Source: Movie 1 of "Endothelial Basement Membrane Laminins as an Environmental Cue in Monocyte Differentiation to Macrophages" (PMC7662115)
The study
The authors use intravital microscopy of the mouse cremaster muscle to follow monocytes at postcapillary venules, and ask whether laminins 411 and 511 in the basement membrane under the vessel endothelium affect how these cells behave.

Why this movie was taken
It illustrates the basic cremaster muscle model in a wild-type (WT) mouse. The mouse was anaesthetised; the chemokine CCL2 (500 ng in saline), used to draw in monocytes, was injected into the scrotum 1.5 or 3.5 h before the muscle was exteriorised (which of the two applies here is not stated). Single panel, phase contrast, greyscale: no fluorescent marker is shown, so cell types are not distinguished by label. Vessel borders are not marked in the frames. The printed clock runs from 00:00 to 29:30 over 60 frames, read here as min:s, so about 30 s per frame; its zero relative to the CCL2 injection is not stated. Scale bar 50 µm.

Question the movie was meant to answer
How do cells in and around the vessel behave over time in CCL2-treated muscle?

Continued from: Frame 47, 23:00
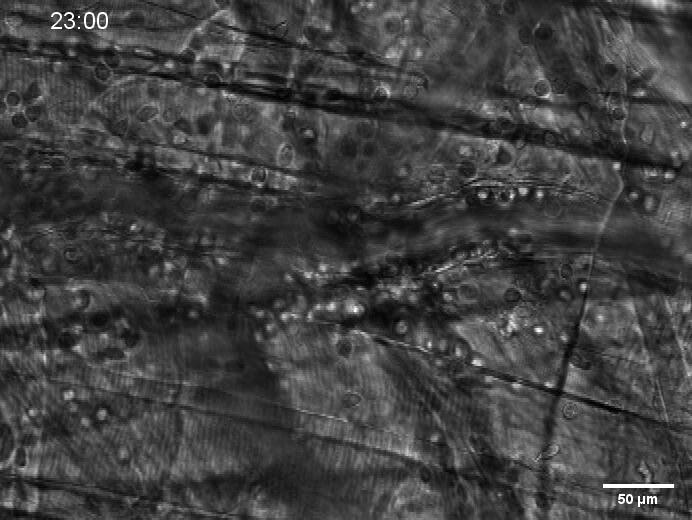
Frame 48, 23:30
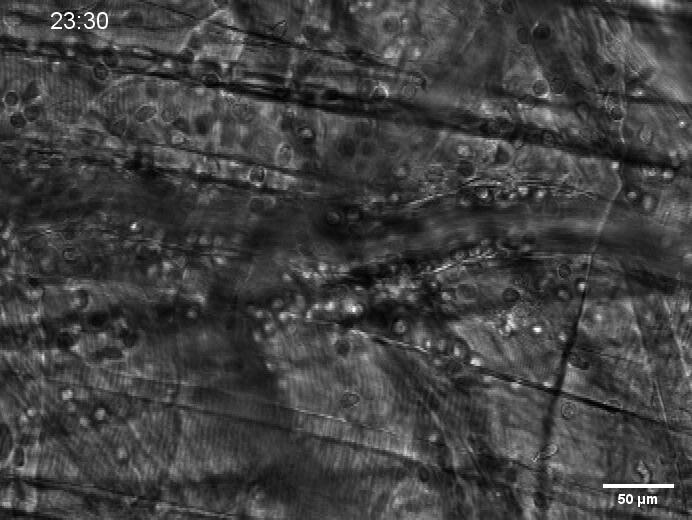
Most cells stay close to their places over these 30 s, as expected at crawling speeds of a few micrometres per minute. Two small bright bodies stand out just under the upper wall, to the left of the established refractile group. Both were already in nearly the same positions at 22:30 and 23:00, so they are retained or slowly creeping leukocytes made clearer by focus, not cells newly caught from the flow. The cell approaching the rear of the group gains about 3 to 4 µm, and the leading cell at the group's right end moves about 1 µm.

At the right end of the lower-wall row, the bright spot gives way to a duller body slightly farther along. It may be the same cell starting to move, with its brightness changing as its depth or shape changes. The row itself resolves into crisp ringed bodies.

The packed clusters and the cells among the fibres move only about 1 µm with the muscle, and no wall crossing can be followed.

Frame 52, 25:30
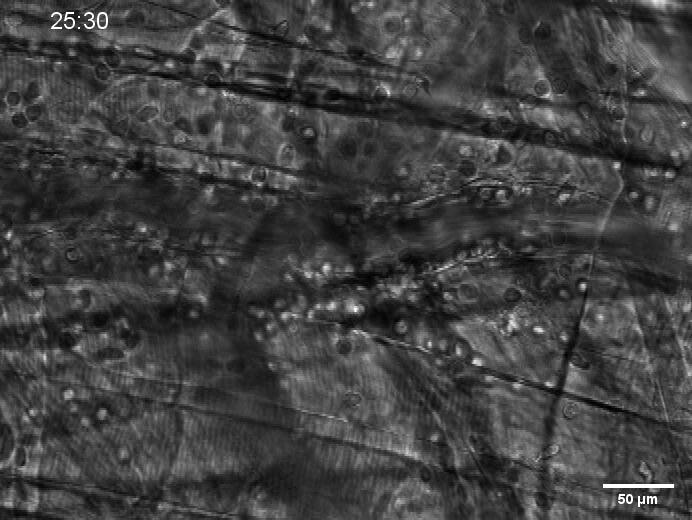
A leukocyte that had barely moved breaks away from the refractile group under the upper wall and crawls onward. This leading cell, which crept at less than 1 µm per minute through the first 23 minutes, covers about 15 µm between 23:30 and 25:30, roughly 8 µm per minute, and leaves a gap of about 20 µm behind it. The body next to it dims into two small specks near its place, so the gap comes mainly from the leader's departure, not from cells detaching out of the middle. At the rear, the approaching crawler joins the group by about 24:00. Cells thus enter at one end and leave at the other, which fits integrin adhesions being strengthened and released as cells pass this stretch of endothelium.

Far to the left along the same wall, a slow cell also speeds up, gaining about 20 µm. The two bodies farther left of the group stay near their places, fainter by 25:30. At the right end of the lower-wall row, the retained body now shifts about 7 µm along the lumen.

The packed clusters and cells among the fibres keep their order, shifting 1 to 2 µm with the muscle. No wall crossing can be followed.

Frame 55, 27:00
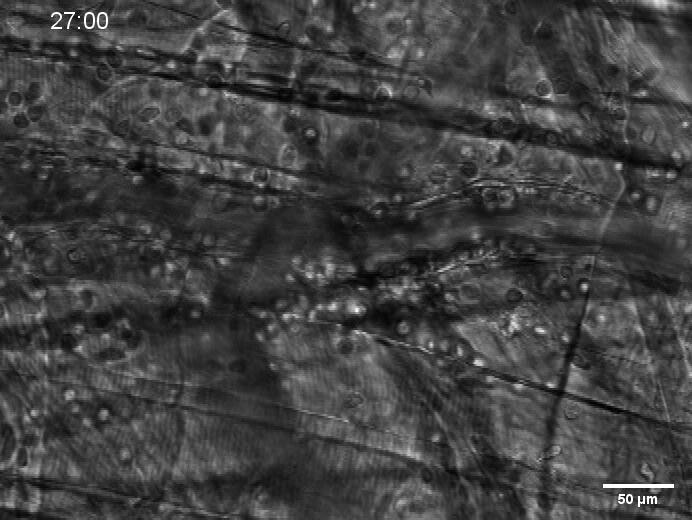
The leukocyte that left the refractile group keeps crawling along the upper venule wall, while its former neighbours stay held. It moves about 7 µm by 26:00, when it stands out as a single very bright body, and about 5 µm more by 26:30, well beyond the 1 to 2 µm tissue shift. Its pace, about 10 µm per minute, is close to the roughly 12 µm per minute reported for patrolling monocytes in microvessels (PMC5742122), but speed alone does not identify the cell. By 27:00 it is dim, with faint traces a few micrometres farther on, so it has probably changed depth or shape rather than detached.

The two left-hand cells of the group keep nearly the same place but become larger, adjoining rings, through flattening or refocusing, and the small specks to their right persist. Farther left, a ringed cell is visible from 26:00 and creeps by only 1 to 2 µm. A dark body inside the lower wall is seen briefly around 26:00 to 26:30, and the retained body at the right end of the lower row moves on by about 5 µm.

The packed clusters and cells among the fibres hold, and no wall crossing can be followed.

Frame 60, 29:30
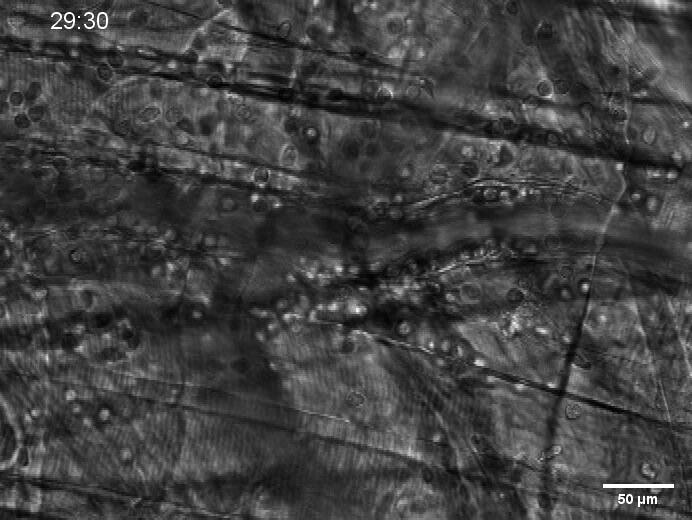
Leukocytes are still crawling along the venule and being held on its upper wall at the end. The cell that left the refractile group can be seen again from 27:30 and followed to about 29:00, some 17 µm farther along, where it meets the bright strand crossing the vessel. Behind it, the two adjoining rings seen at 27:00 and the specks beside them read by 29:30 as a row of about four compact bodies in nearly the same places. The lower-wall row also resolves into crisp beads by 29:00, so this is mainly refocusing, not capture of new cells. Farther left, the ringed cell creeps onward by several micrometres and is joined by other small rings, and two cells far to the left each gain 10 to 20 µm along the wall.

The packed clusters and the cells among the fibres keep their places beside streaked flow. Over 29.5 min, the movie therefore shows two behaviours in the vessel, prolonged retention and slow crawling, with every clear crawler going the same way; both are probably integrin-mediated for cells inside the vessel. No complete wall crossing can be followed, so the origin of the outside cells, and which cells are monocytes, remain unresolved.

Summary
In the CCL2-treated cremaster, leukocytes are probably recruited through the venule. From other work, they roll, arrest through activated integrins, crawl, then cross the endothelium and its basement membrane. Recruitment already seems under way at 00:00, with round cells along both walls and many outside.

For 29.5 min, the vessel shows slow crawling beside prolonged retention. At least ten cells can be followed along the walls or over the lumen, at about 1 to 10 µm per minute and all in the same direction, while the muscle and the clusters outside the wall show no net movement. One cell travels about 140 µm beneath the upper wall between 14:00 and 29:30, and another about 60 µm from left of the clusters into the lower-wall row between 02:00 and 24:00. The refractile group under the upper wall looks stable but is a slow-moving queue: cells crawl in at about 5 to 7 µm per minute (reaching it near 09:30, 20:00 and 24:00) and slow down. Its leading cell creeps at less than 1 µm per minute until 23:00, then leaves at about 8 µm per minute. Members of the lower-wall row creep only about 1 µm per minute or less and keep their order.

Focus drift, obvious at 04:00 and 22:00, makes cells brighten, ring or fade without arriving or leaving. No wall crossing can be followed.

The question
The movie answers it in part. Cells at the wall are not simply arrested: many crawl, with pauses and changes of speed, and others stay nearly in place for the whole recording. Speeds are near those reported for monocytes patrolling microvessels, about 12 µm per minute (PMC5742122), and far below rolling. Cells among the fibres stay within a few micrometres, although some change shape.

The movie does not show transmigration, identify monocytes, or establish which side of the endothelium each cell occupies. Fast rolling would be missed at 30 s intervals. With one wild-type vessel and no comparison, it says nothing about CCL2 dependence or the laminins.

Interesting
1. Crawlers slow down on one stretch of upper wall and speed up on leaving it. Local adhesion molecules, chemokine, flow or basement membrane composition could cause this; in venules, leukocytes preferentially exit where laminin α5 is low (PMC12677898). Confidence in the slowing is high, in its cause low. Labelled leukocytes tracked at faster intervals, followed by ICAM-1, VCAM-1 and laminin α5 staining of the same vessel, could test it.

2. Every clear crawler goes the same way. Patrolling monocytes in the microcirculation are reported to move mostly regardless of flow, whereas neutrophils show a downstream bias (PMC5742122). Flow direction cannot be read here. Imaging flow with fluorescent beads and using CX3CR1- or CCR2-reporter mice could show whether shear steers these cells and which leukocytes they are.

3. Some cells among the fibres change shape in place. A bright cell near the scale bar is round at 00:00, elongates gradually to about 15 µm by 13:30 to 23:00, and rounds up by 29:30; a dark cell below the clusters becomes teardrop-shaped by 13:30 and is rounder again by 25:30. They may be probing the matrix without migrating. Confidence in the shape change is moderate, in its meaning low; confocal stacks could test it. The clusters outside the lower wall barely disperse and may be emigrated cells retained beside the vessel, or resident cells.

